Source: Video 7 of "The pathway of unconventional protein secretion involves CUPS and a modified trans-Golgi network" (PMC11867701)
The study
The authors starve budding yeast in potassium acetate, which triggers release of proteins lacking a signal sequence, and use live imaging and mutants to study CUPS, the Grh1-marked compartment linked to this secretion.

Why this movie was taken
It is part of the description of Grh1-positive structures early in starvation. The caption says "same cells as in Video 1", but the two colours and grid size fit Video 5 instead: cells expressing Grh1-2xmCherry and GFP-Snc2 (a v-SNARE), after 1 h in 2% potassium acetate. By the paper's usual colours, magenta is Grh1 and green is Snc2; this caption does not state the colours. Single panel, a 3D rendering from super-resolution confocal live imaging (SCLIM; optical sections 100 nm apart, deconvolved). 10 s between time points, played at 20× speed; about 16 distinct images, each held for many file frames. One grid square is 0.53 µm. No clock; cell outlines are not marked.

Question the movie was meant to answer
How do Grh1-positive structures behave over time early in starvation, in number, size, shape and position?

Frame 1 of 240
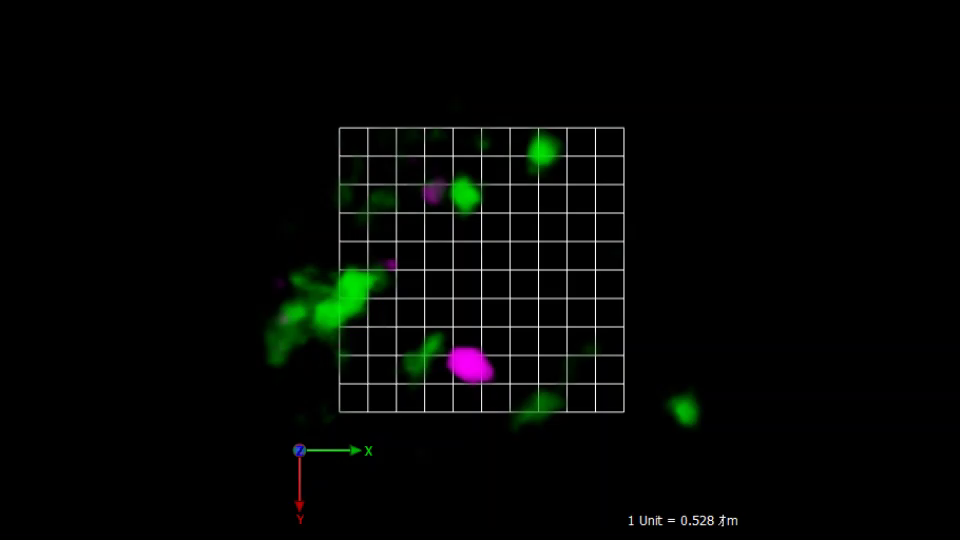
Budding yeast, starved for about an hour in potassium acetate, hold most of the Grh1 in view in one large compartment, probably a forming CUPS. Grh1 is the yeast GRASP protein; in growing cells it sits at the early Golgi and ER exit sites, and starved cells move it to one or two larger compartments, the CUPS, linked to release of proteins that lack a signal sequence (PMC4868542). Snc2 is a v-SNARE that carries secretory vesicles to fusion at the plasma membrane, then returns by endocytosis through endosomes and the late Golgi. Imaging both asks whether Grh1 structures grow, divide, move or meet this post-Golgi traffic. I assign the markers by the paper's usual scheme; the Snc2 label is likely rather than certain, because the late Golgi flippase Drs2 was paired with Grh1 in the same way.

The main Grh1 body is an oval of about 0.8 by 0.6 µm, far larger than a single transport vesicle. Two weaker Grh1 structures, one only about 0.2 µm across, lie beside Snc2 membranes. Snc2 occupies separate rounded bodies and a branched cluster about 2.5 µm long, probably clustered endosomal or late Golgi membranes. The main Grh1 body and Snc2 do not overlap, so they mark largely distinct compartments here, although neighbours lie within half a micrometre. Without cell outlines, I cannot tell which structures share a cell, and one time point cannot show whether neighbours exchange material.

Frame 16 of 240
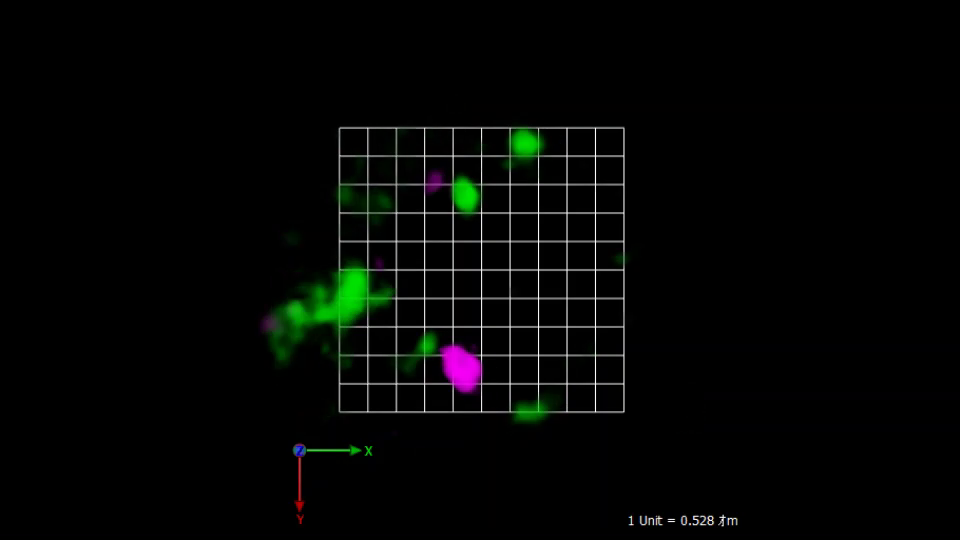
The large Grh1 compartment stays a single body but changes shape and orientation within one time step, about 10 s. It shifts by roughly 0.2 µm, its long axis becomes steeper, and a blunt corner now points toward the neighbouring Snc2 membrane. Such flexibility suggests a deformable membrane cluster, although tumbling of a fairly rigid body in the cytoplasm could look similar in projection. A very faint Grh1 speck beside it could be a fragment leaving or arriving, but one image cannot decide.

Snc2 membranes remodel more. The branched cluster loses its two-lobed outline and now has a thin side arm about 0.5 µm long, as tubulating endosomal or late Golgi membranes might. The rod beside the large Grh1 body now has its Snc2 concentrated at the nearer end, yet the two markers remain separate. One isolated Snc2 body is gone, having perhaps moved, fused or left the imaged volume. The small Grh1 structures persist but shift, and the one beside the cluster dims.

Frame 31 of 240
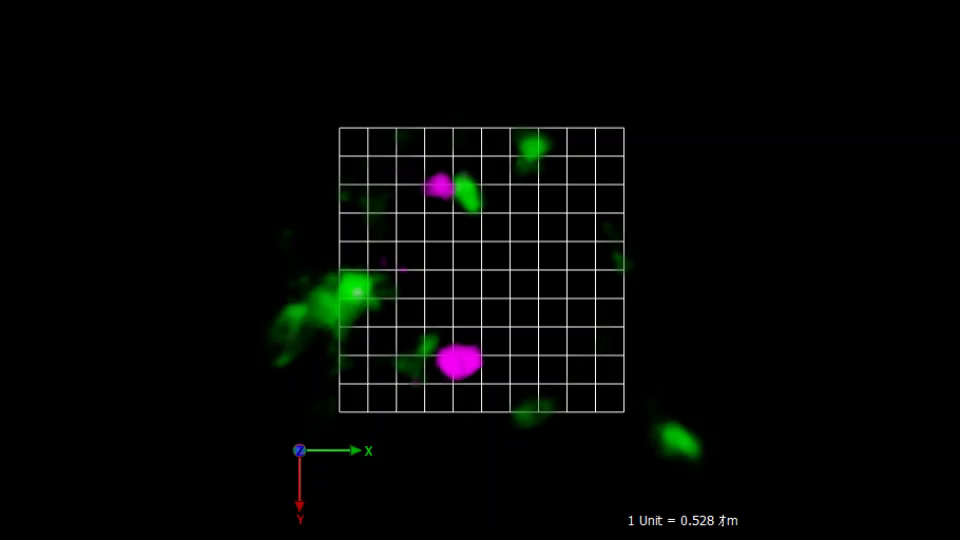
The large Grh1 compartment keeps its identity while losing its corner and relaxing into a smoother, slightly smaller oval, about 0.8 by 0.6 µm. Its long axis has swung sideways, again within about 10 s. It shows no division or growth, and the faint speck beside it is gone, so a lasting fragment is not supported.

The second Grh1 structure changes most: its signal rises about sevenfold, it reaches about 0.5 µm and it now abuts its Snc2 neighbour. Ten seconds is too short for new synthesis to explain this, so Grh1 membranes probably coalesced there or moved into better view in depth. The two markers touch with almost no overlap and remain side by side.

Snc2 membranes keep remodelling: the cluster's side arm has given way to short, faint projections. A pale spot within the cluster may be Grh1 overlapping Snc2, but could be two structures stacked in projection. Faint Grh1 specks lie nearby. An isolated Snc2 body appears at the edge of the view, perhaps the one lost earlier.

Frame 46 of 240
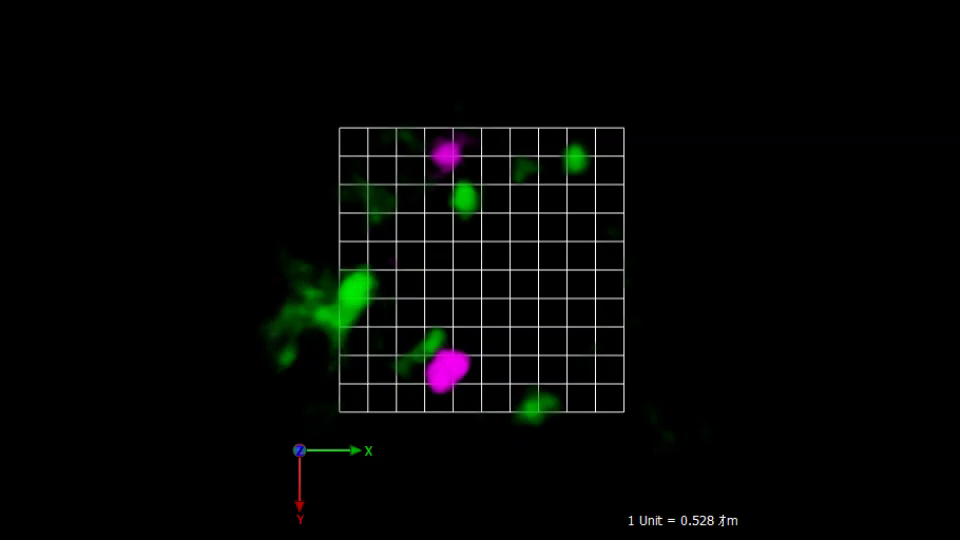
The two Grh1 structures behave differently: the large compartment shifts only locally, while the smaller one appears to travel. The large body moves about 0.25 µm toward the neighbouring Snc2 rod, tilts parallel to it and gains a shallow dent, yet stays one piece of similar size. The rod is now a continuous bar about 1 µm long, touching Grh1 along one side without visible mixing. This could be tethering or simply crowding.

The second Grh1 structure lies about 0.6 µm away from its last position, with a faint extension, and has separated from its Snc2 partner, which barely moved. That contact was therefore brief, without evident fusion, unless a different Grh1 structure has entered view.

The Snc2 cluster condenses into a thick rod joined to a finer network, as remodelling endosomal or late Golgi membranes might. Its pale spot has vanished, so lasting Grh1 overlap there is unsupported. Isolated Snc2 bodies have also rearranged, and one has almost disappeared, perhaps by moving out of the imaged depth.

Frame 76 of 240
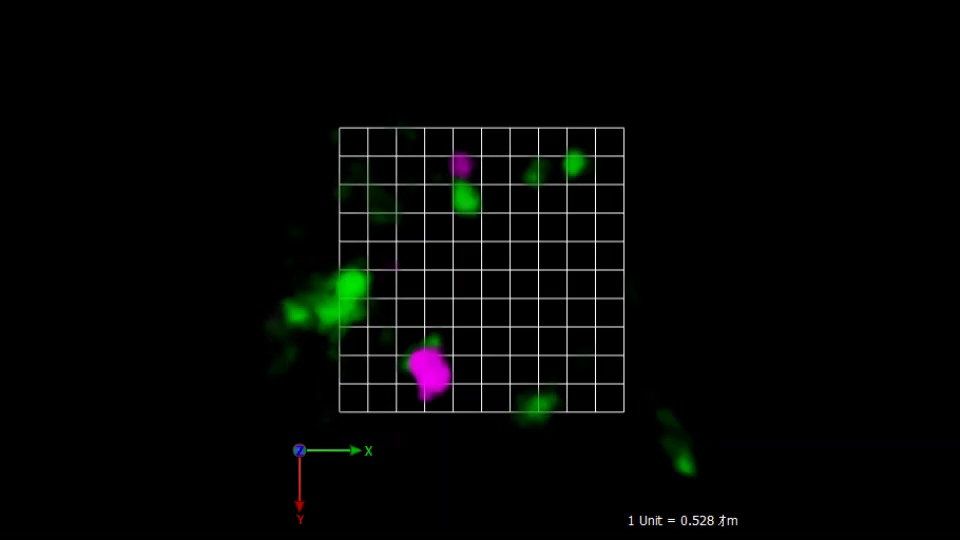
The large Grh1 compartment remains one piece in projection while being reshaped over these 20 s. It first flattens, then swings its long axis to the opposite tilt and reaches about 1 µm, with a small knob at one end. The knob could be a budding domain or a lobe rotated into view. The body also moves about 0.3 µm over the neighbouring Snc2 rod, which now shows only along two edges. Most of the rod is probably behind Grh1 in this projection, so this need not be membrane mixing.

The second Grh1 structure moves back against its Snc2 partner, closing most of the gap between them, while its signal falls to less than half. These neighbours can therefore separate and meet again, still side by side. Grh1 may be dispersing or moving in depth.

The Snc2 cluster draws its fine network into a few compact lobes, consistent with continuing endosomal or late Golgi remodelling. Farther away, an elongated Snc2 structure strengthens, probably by entering the imaged depth.

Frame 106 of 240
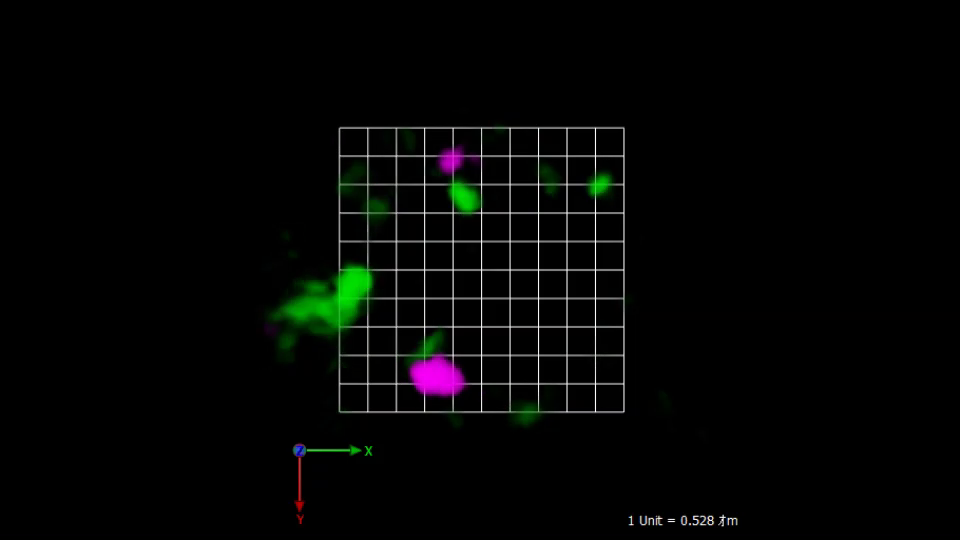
The large Grh1 compartment again changes shape without dividing. Its knob gives way to a pointed projection on another side, with a faint Grh1 speck about 0.5 µm beyond, but 10 s later both are gone and the body is a broad, irregular mass about 1.0 by 0.75 µm. This weakens the budding idea: the projections look like transient deformations, although a tiny carrier could have come or gone. The broader outline may be rotation rather than growth. The body also shifts off the Snc2 rod, which reappears as a thin, separate bar along its edge, supporting overlap in projection rather than mixing.

The second Grh1 structure draws away from its Snc2 partner, then rounds up and brightens close to it again, so lasting dispersal is not supported. Repeated returns hint at loose tethering, or merely confinement.

The Snc2 cluster reopens into a looped network, then a thick rod with branching arms, so its compact lobes were temporary. The distant elongated Snc2 structure vanishes within one step, probably leaving the imaged depth.

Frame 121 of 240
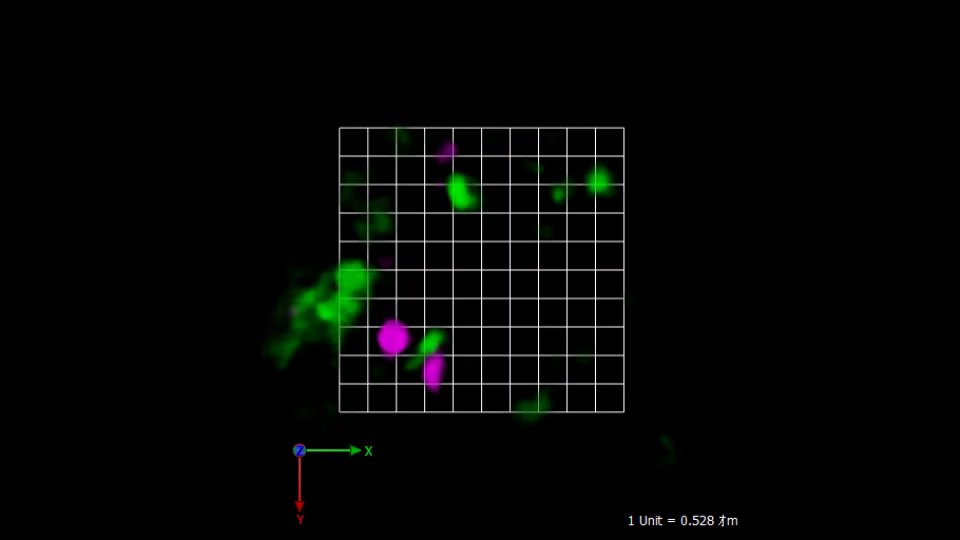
The large Grh1 compartment is replaced by two bodies within about 10 s, the first sign of separation after repeated shape changes. The narrow body, about 0.7 by 0.4 µm, stays within about 0.15 µm of where the compartment was centred, while the nearly round one, about 0.6 µm across, lies about 1.1 µm from that place, across the Snc2 rod. Their centres are about 1 µm apart. Together they cover roughly four-fifths of the earlier projected area and give about three-quarters of its signal, so a split that shares out existing Grh1 membrane could supply both. No connecting neck was caught, so the broad mass could instead have been two abutting bodies that parted, or the round body could have risen from another depth as the original shrank.

The Snc2 rod now lies between them, brighter and touching the narrow body at one end. It could be wedged there by chance; nothing shows that it drives the separation.

The second Grh1 structure shrinks and dims again, while the Snc2 cluster opens into a perforated, branching network. A pale spot reappears within it, possibly Grh1 overlapping in depth.

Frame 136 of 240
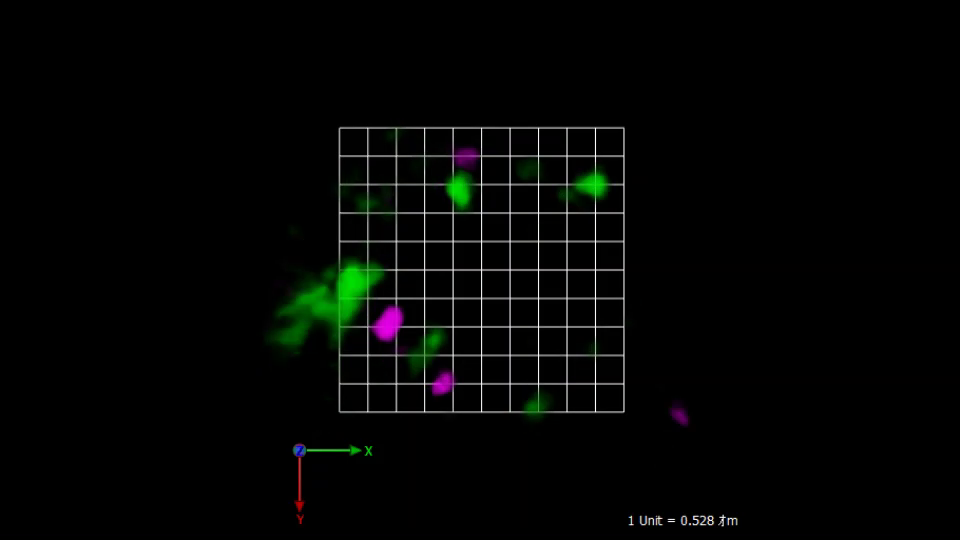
The two Grh1 bodies stay separate and move farther apart, so the separation has lasted at least one more step. Their centres go from about 1.0 to 1.5 µm apart, each body shifting roughly 0.3 µm in opposite directions. The round one becomes a compact oval, about 0.65 by 0.4 µm, while its partner shortens to about 0.45 µm and loses nearly half its signal. Part of that Grh1 may be dispersing, but tilting or leaving the best-imaged depth would look the same. A faint Grh1 speck between them could be a small fragment, though earlier specks did not last.

The Snc2 rod also dims and lies about 0.4 µm from either Grh1 body, so that contact was brief and the rod is unlikely to be holding them together.

The second Grh1 structure moves nearer its Snc2 partner and recovers slightly, but stays weak and does not touch it. A new Grh1 body appears far away, probably entering the imaged depth. The Snc2 cluster draws back into a thick rod with arms and loses its pale spot, again giving no support for lasting Grh1 overlap.

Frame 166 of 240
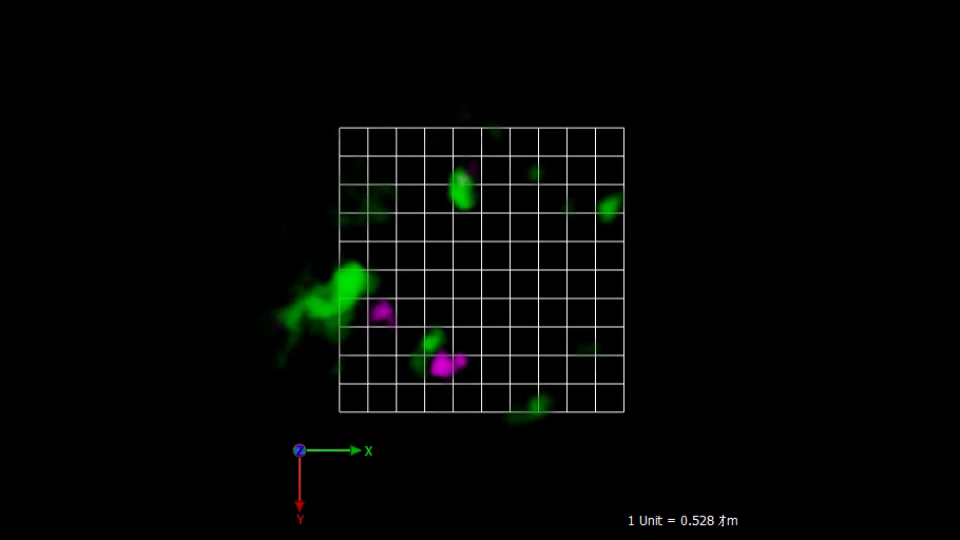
The balance of Grh1 between the two separated bodies reverses over these 20 s, though they remain about 1.5 µm apart. The smaller body first brightens and enlarges, then moves about 0.35 µm to touch the Snc2 rod and gains a side lobe about 0.25 µm across. Its recovery weakens my suggestion that its Grh1 was dispersing; movement in depth probably explains much of the dimming. The other body first gains a weak tail, then shrinks to about 0.4 µm and loses two-thirds of its signal. Simple transfer between them does not account for this: the smaller body gains far less than the other loses, their pooled Grh1 signal falls by about a third in the last step, and no carrier is seen. Movement in depth or some dispersal is likelier. The lobe could be a joining fragment or a bud.

The second Grh1 structure fades to a trace as a pale spot appears inside its Snc2 partner. Grh1 has probably moved over or under that membrane, since one image cannot show fusion. The distant Grh1 body disappears within one step. The Snc2 cluster briefly opens into loops, then thickens into a bent rod, continuing its reversible remodelling.

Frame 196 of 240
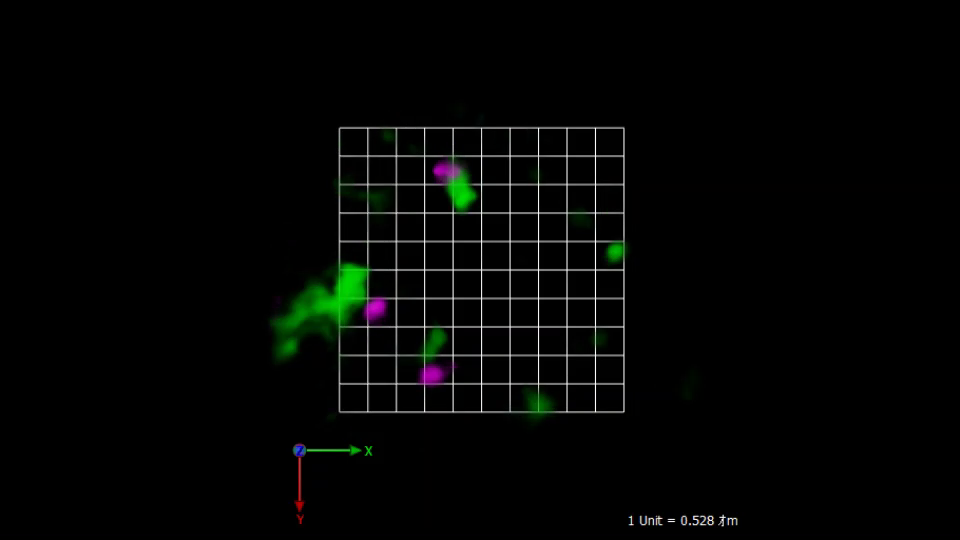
The two bodies from the former large Grh1 compartment remain separate, with no sign of rejoining over these 20 s. Their centres move from 1.5 to about 1.9 µm apart, then back to about 1.6 µm. The weaker body rebounds to a bright, compact 0.5 µm before both become smaller and dimmer. That last shared decline does not fit simple exchange of Grh1 between them; movement in depth or some dispersal is likelier.

The side lobe shrinks to a point, then only a faint speck remains. It probably merged back or turned out of view, so lasting budding is unsupported. Its parent body leaves the Snc2 rod and then returns to the rod's end, another reversible contact. The other body now nearly touches the Snc2 cluster, which broadens and then reopens into branches.

The second Grh1 structure reappears beside its Snc2 partner, then strengthens at one end with a small pale overlap. Its return supports passage over or under that membrane rather than permanent fusion.

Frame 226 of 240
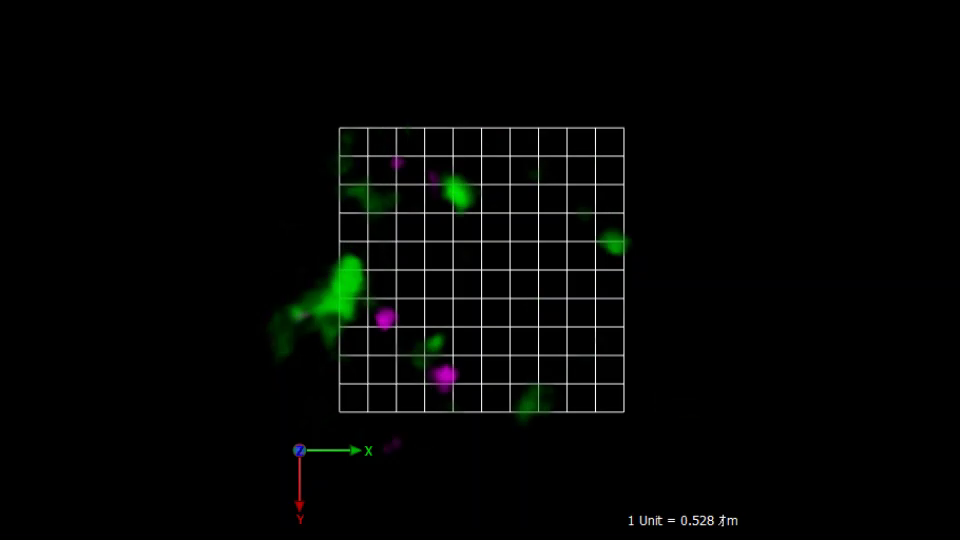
The two bodies from the former large Grh1 compartment remain separate to the last image, roughly 1.6 µm apart and about 0.4 to 0.5 µm across. Separation lasting about 70 s makes a brief projection effect unlikely, though a true split and two clustered bodies parting still look alike. The body beside the rod brightens slightly, but the other stays smaller and weaker. Their pooled Grh1 signal has levelled off at under a third of what the single compartment gave just before the separation, so some Grh1 has dispersed, moved out of depth or bleached.

Neither holds its Snc2 neighbour: one slides about 0.25 µm off the rod's end, losing its speck, while the other moves away from the cluster. The rod thins, then becomes a bright spot with a weak remnant, perhaps by fragmenting or tilting.

The second Grh1 structure stretches into a tail overlapping its Snc2 partner more than at any earlier time, then shrinks to a faint sliver 10 s later, so even this overlap does not last. A 0.2 µm Grh1 spot appears about 0.7 µm from the sliver; it could be a piece that left, or an unrelated structure entering view. The Snc2 cluster opens a loop, then thickens again, with a small pale overlap in one arm.

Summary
After about an hour of starvation, these yeast hold most of the visible Grh1 in one large body, probably a forming CUPS, beside membranes that probably carry Snc2 and so belong to post-Golgi and endocytic traffic. From 0 to 70 s the large Grh1 body stayed in one piece in projection, but it tilted, bulged and flattened, reaching about 1 µm. By 80 s two bodies had replaced it, a narrow one near the old centre and a round one about 1.1 µm away. They moved up to about 1.9 µm apart and were still separate at 150 s, about 70 s later. Either one body split, two clustered bodies parted, or one arrived from another depth.

A second Grh1 structure repeatedly approached and left its Snc2 partner, brightening and fading. The Snc2 cluster switched between rod, loop and branched forms within 10 s steps but stayed in place, as endosomal or late Golgi membranes might. Grh1 and Snc2 often touched and sometimes overlapped in projection, without lasting merger. The movie does not show cargo or secretion.

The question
This movie answers the question partly. Number is not fixed: one large Grh1 body (frames 1–106) becomes two (frames 121–226), while specks come and go. Size ranges from specks of about 0.2 µm to a body of about 1 µm; the two later bodies are mostly 0.4–0.6 µm. Shape changes at nearly every step, through ovals, knobs and points (frames 46, 76, 106 and 166). Position shifts locally, by up to about 0.35 µm per step, with the separation as the largest rearrangement. Grh1 remains largely distinct from Snc2. True division, growth and loss stay unresolved because 10 s gaps, projection and depth movement hide intermediates, cells are not outlined, and there is no fed control.

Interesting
1. Grh1 signal in the large body did not fall for the first 70 s, then the two bodies together dropped to under a third of the 70 s level by 130 s. Single large Grh1 bodies in two of the paper's other one-hour recordings lost only about 30–40% over 150 s, more gradually, so bleaching alone is a poor explanation. Grh1 may disperse once the body separates, or the pieces may move out of depth. Confidence in the drop is moderate, and in dispersal low, because the rendered display is not a calibrated intensity. Summing raw intensity through the whole volume would test it; photoconverting one body would show whether Grh1 is shared.

2. The second Grh1 structure meets its Snc2 partner at least three times (frames 31, 61–76 and 166–211), with gaps of about 0.1–0.3 µm between. This could be loose tethering or confinement in a small space. Confidence in the returns is moderate, and in tethering low. Comparing contact durations with randomised tracks, then depleting candidate tethers, would separate these.

3. An isolated Snc2 body seems to follow a curved path, ending about 2.1 µm from its start after 150 s (frames 1, 46, 106, 166 and 226), perhaps along the cell cortex or vacuole. Its steps add up to about 4.6 µm, or 30 nm/s, far slower than the roughly 3 µm/s at which myosin V carries yeast secretory vesicles (PMC9671497), though 10 s gaps would miss fast runs. At about 0.4–0.6 µm it is also too large for one vesicle. Identity is uncertain: one step, at frame 46, is a 0.8 µm jump with a second faint body nearby. Faster imaging with plasma membrane and vacuole markers would test this.

